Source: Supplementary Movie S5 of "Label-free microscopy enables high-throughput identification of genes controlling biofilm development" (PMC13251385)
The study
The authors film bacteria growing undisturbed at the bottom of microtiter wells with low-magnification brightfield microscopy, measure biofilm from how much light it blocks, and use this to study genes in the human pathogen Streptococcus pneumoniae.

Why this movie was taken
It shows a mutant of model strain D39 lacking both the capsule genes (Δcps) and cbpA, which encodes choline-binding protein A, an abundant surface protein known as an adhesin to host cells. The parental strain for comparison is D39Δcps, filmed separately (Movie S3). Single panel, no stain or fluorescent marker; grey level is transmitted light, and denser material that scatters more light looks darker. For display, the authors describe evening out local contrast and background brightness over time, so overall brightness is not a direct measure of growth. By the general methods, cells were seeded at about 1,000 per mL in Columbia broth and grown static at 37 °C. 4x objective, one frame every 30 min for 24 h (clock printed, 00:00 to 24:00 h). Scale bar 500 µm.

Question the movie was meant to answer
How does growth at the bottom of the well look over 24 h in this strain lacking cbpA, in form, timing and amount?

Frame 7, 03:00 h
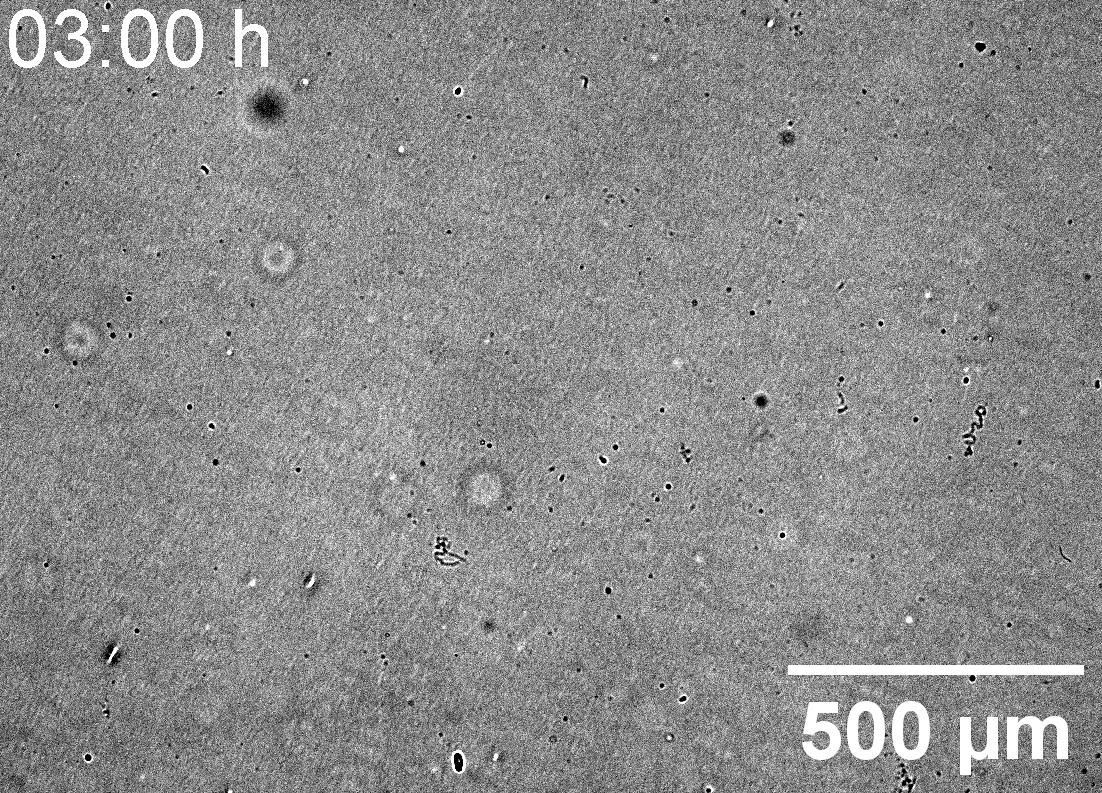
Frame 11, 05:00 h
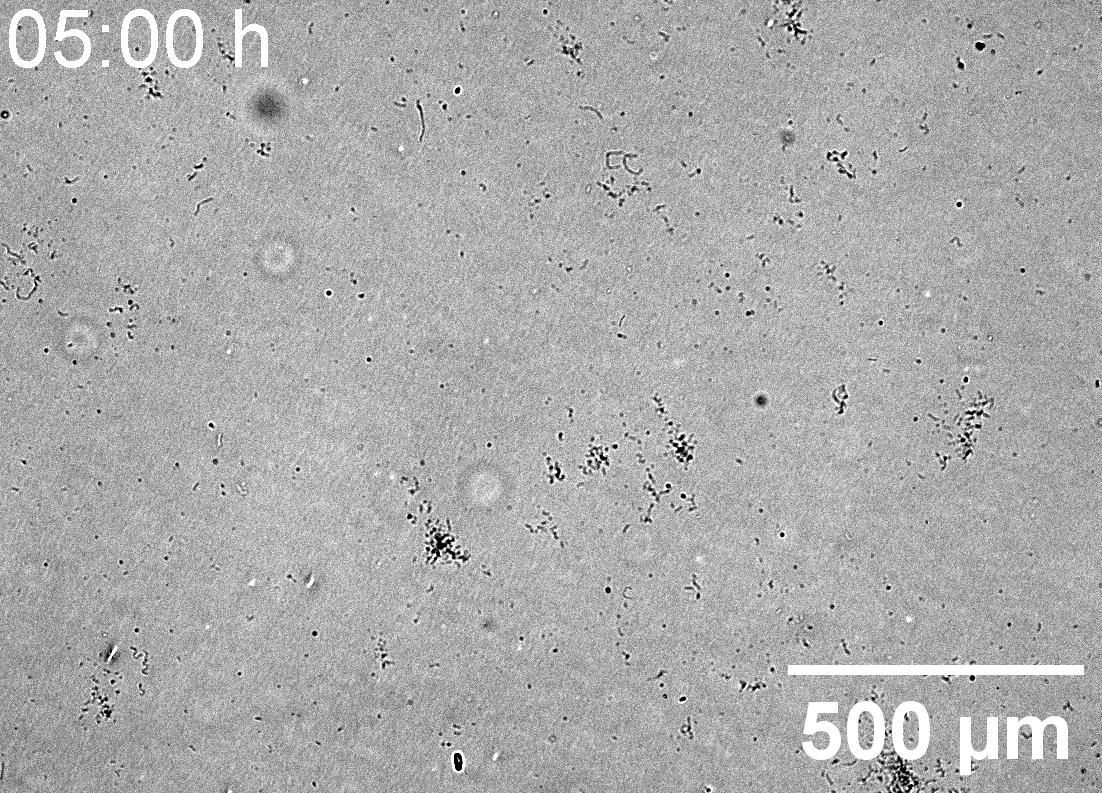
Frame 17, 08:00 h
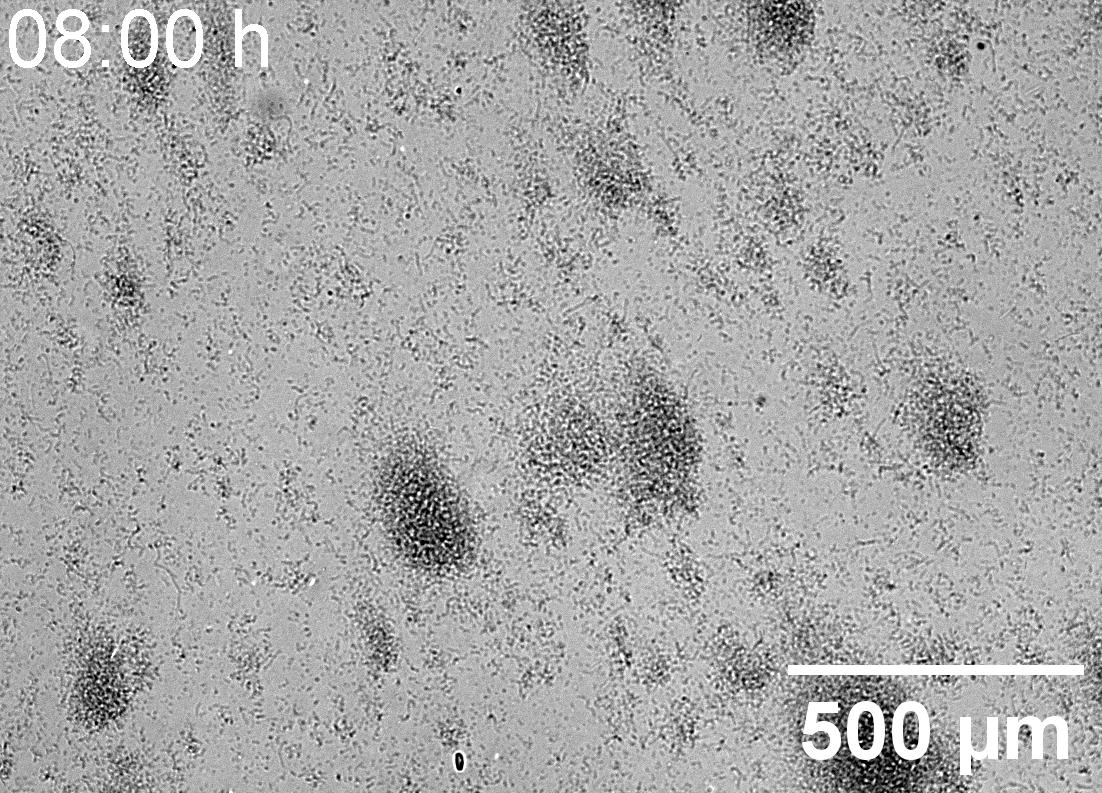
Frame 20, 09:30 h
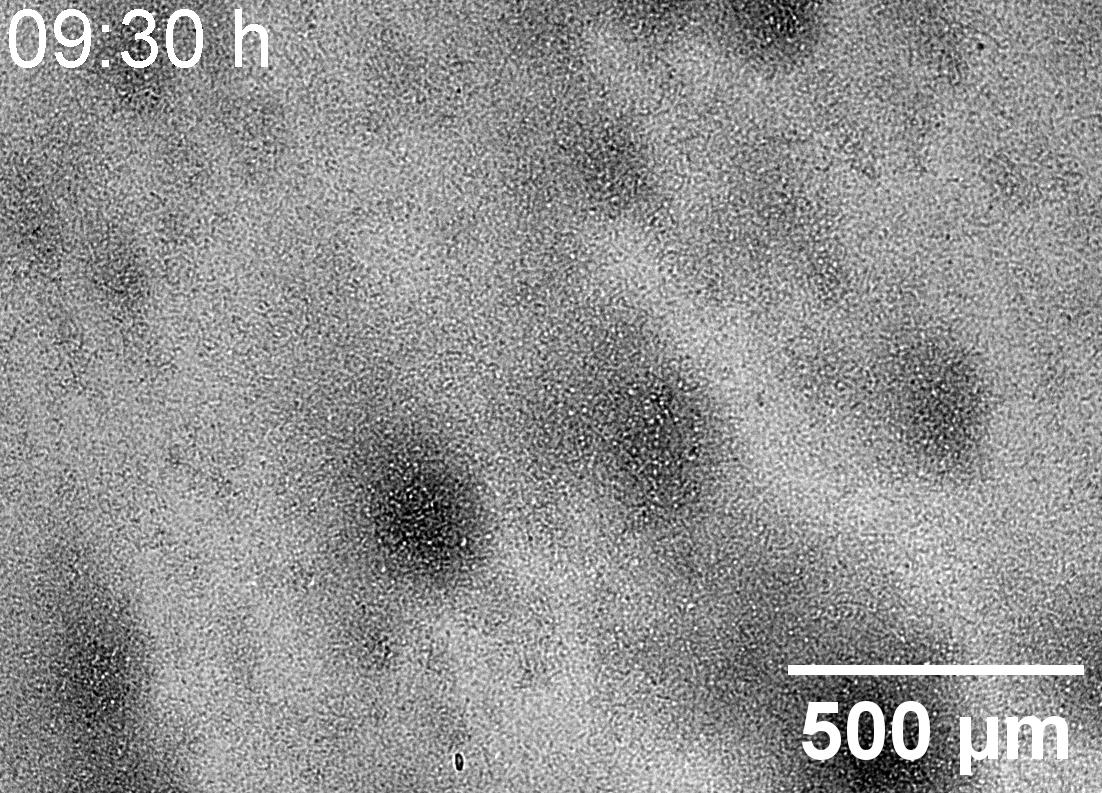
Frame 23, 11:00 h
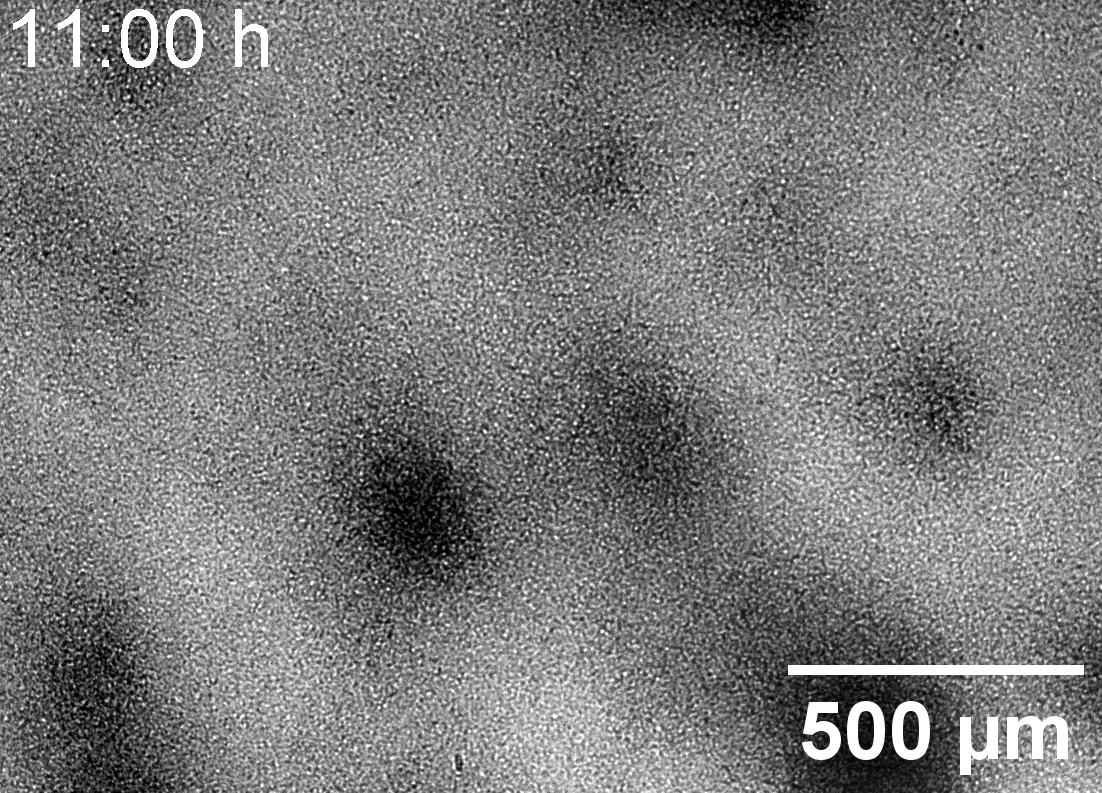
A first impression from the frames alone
Anchored colony heads shed a mobile fraction in one shared direction, starting by about 04:00 h. By 04:00 to 05:00 h short pieces already trail toward the upper left of the clump left of centre and of the colony to its right. By 06:00 to 08:00 h both colonies are comet-shaped, with a dense head and a sharper opposite edge. Non-motile cocci cannot choose a shared direction, so an outside bias such as convection, tilt or evaporation-driven flow is likely. The unexplained part is that cells of one genotype split into a held head and drifting offspring. This may mean that founders and early daughters stick better than later ones, or that the head is held by chain entanglement rather than by contact with plastic. The parent in Movie S3 reportedly lacks a steady direction, so loss of CbpA could enlarge the mobile fraction, but a different local flow in that well is an equal explanation.

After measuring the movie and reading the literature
One-sided settling beside clumps, not visible drift
In one well of a pneumococcal mutant, new pieces that stay put land slightly more often on one side of older bacteria (309 of 534), and a similar weak bias appears in a different strain whose cbpA gene was not deleted, so loss of the surface protein CbpA is not needed; weak liquid movement is a likely but untested cause.

What fails comes first. A direction shared by whole colonies is not shown: 16 of 25 are denser toward the upper left (p=0.23). No piece is seen drifting. The cause cannot be tested, because there are no beads, short intervals, rotated plates or replicate wells.

What is seen is narrower. One clump left of centre grows in place from a single chain. Separate pieces lie at its upper left by 02:30-03:30 h and form a tail by 05:00-06:30 h. At 06:00 h that sector is 18% dark and the other seven are 7% or less. Colonies across the field share a steep long axis (p 0.008 or smaller at four times). New pieces that stay lie on the upper-left side of older bacteria in 309 of 534 cases and in 11 of 12 field blocks (block p=0.005), but show no such bias relative to fixed dust (30 of 68, p=0.78). The bias is found only at about 20-50 um, not farther out.

Most pieces in the tail stay put: 59 of 69 have material within 2 px half an hour later, though crowding alone would give about half. Yet only 51% of all brand-new pieces are seen again, so brief movement by some is possible. 'Held head and drifting offspring' is therefore better read as a held clump with pieces that settle nearby. That these pieces are its offspring is inference.

Loss of CbpA is not required for a bias. Movie S4, a different strain without this deletion, has one by the dipole test (0.202 at 164 degrees, p=0.007), although by plain count it is weak: 182 of 340 pieces, 14 of 25 colonies. The parent in S3 has no shared axis and no significant bias (144 of 287; dipole 0.177 at 56 degrees, p=0.06). With one well per strain, a CbpA contribution remains open.

A possible source is handling: a robotic arm moved the plate for each imaging. Convection would look the same, and another mutant well has a smear along the other diagonal (Fig 5C).

The paper reports similar mutant and parent growth until about 8-9 h and a looser form later, with no mention of tails found. Figs 3-6 do not show this; the S8 and S9 pictures could not be opened. Flow-placed daughters near a held mother are known in Caulobacter. What remains is a small bias in a new setting, useful as a caution when colony shape in robot-handled static plates is read as genotype.

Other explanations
(1) Steady convection or evaporation flow as the source: about 30%; same prediction at 30-min spacing, cannot be separated here. (2) Loss of CbpA enlarges the shed fraction: about 20% as a contributor. For: S5 has a shared axis and S3 does not; the paper infers weaker cell-to-cell adhesion. Against: one well per strain; S4 shows a bias without the deletion; dipole sizes near colonies are alike in S5, S3 and S4 (0.173, 0.177, 0.202), though S3 is not significant. Needed test, replicate wells under known flow, cannot be run. (3) Founders stick better than later cells: about 5%; lineages cannot be followed. (4) Chain geometry and neighbouring founders: about 25%; favoured by 16 of 25 colonies (p=0.23), opposed by 11 of 12 blocks. (5) Optical asymmetry: about 5%; the dust control shows no like-directed bias in S5 (30 of 68, p=0.78) or S4 (0.148 at -104 degrees, p=0.065). (6) Tilted or sloping well bottom: about 10%, not testable. These overlap, so they need not sum to 100%.

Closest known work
PMC6554397 (Rossy et al. 2019, passages opened): Caulobacter mother cells stay attached; daughters attach just downstream or are carried off by flow, and cells without flagella form patches. Same: anchored source, offspring settling nearby or placed by flow. Different: imposed channel flow and built-in stalk/swarmer division. What is left as new: only the setting, a small bias in non-motile cocci in a nominally static, robot-handled well. By abstract only, not opened: PMC6637047 (S. aureus microcolonies carried downstream under shear) and PMC4683532 (S. aureus comets on agar, a different process); PMC11263347 (E. coli in flow). PMC13251385 (source, opened): CbpA and later stability, no direction.

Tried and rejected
Two first detectors masked S5 and S4 wrongly; their S5 and S4 values are not used; redone in a check. Per-colony polarity is not significant in any movie: 16, 11 and 14 of 25. S4 head dipoles are also not significant (p 0.13-0.73), so that test is insensitive and its null in S3 is weak. Arrivals around hand-picked heads also lean upward in S3, so they were not used to compare strains. Random points give dipoles of 0.01-0.04. Dust controls are small samples: S5 p=0.78, S3 p=0.067, S4 p=0.065, in other directions from the bacterial bias. My earlier tail-box persistence of 86-100% lacked a crowding control; the stricter figure is 59 of 69 against 0.48.

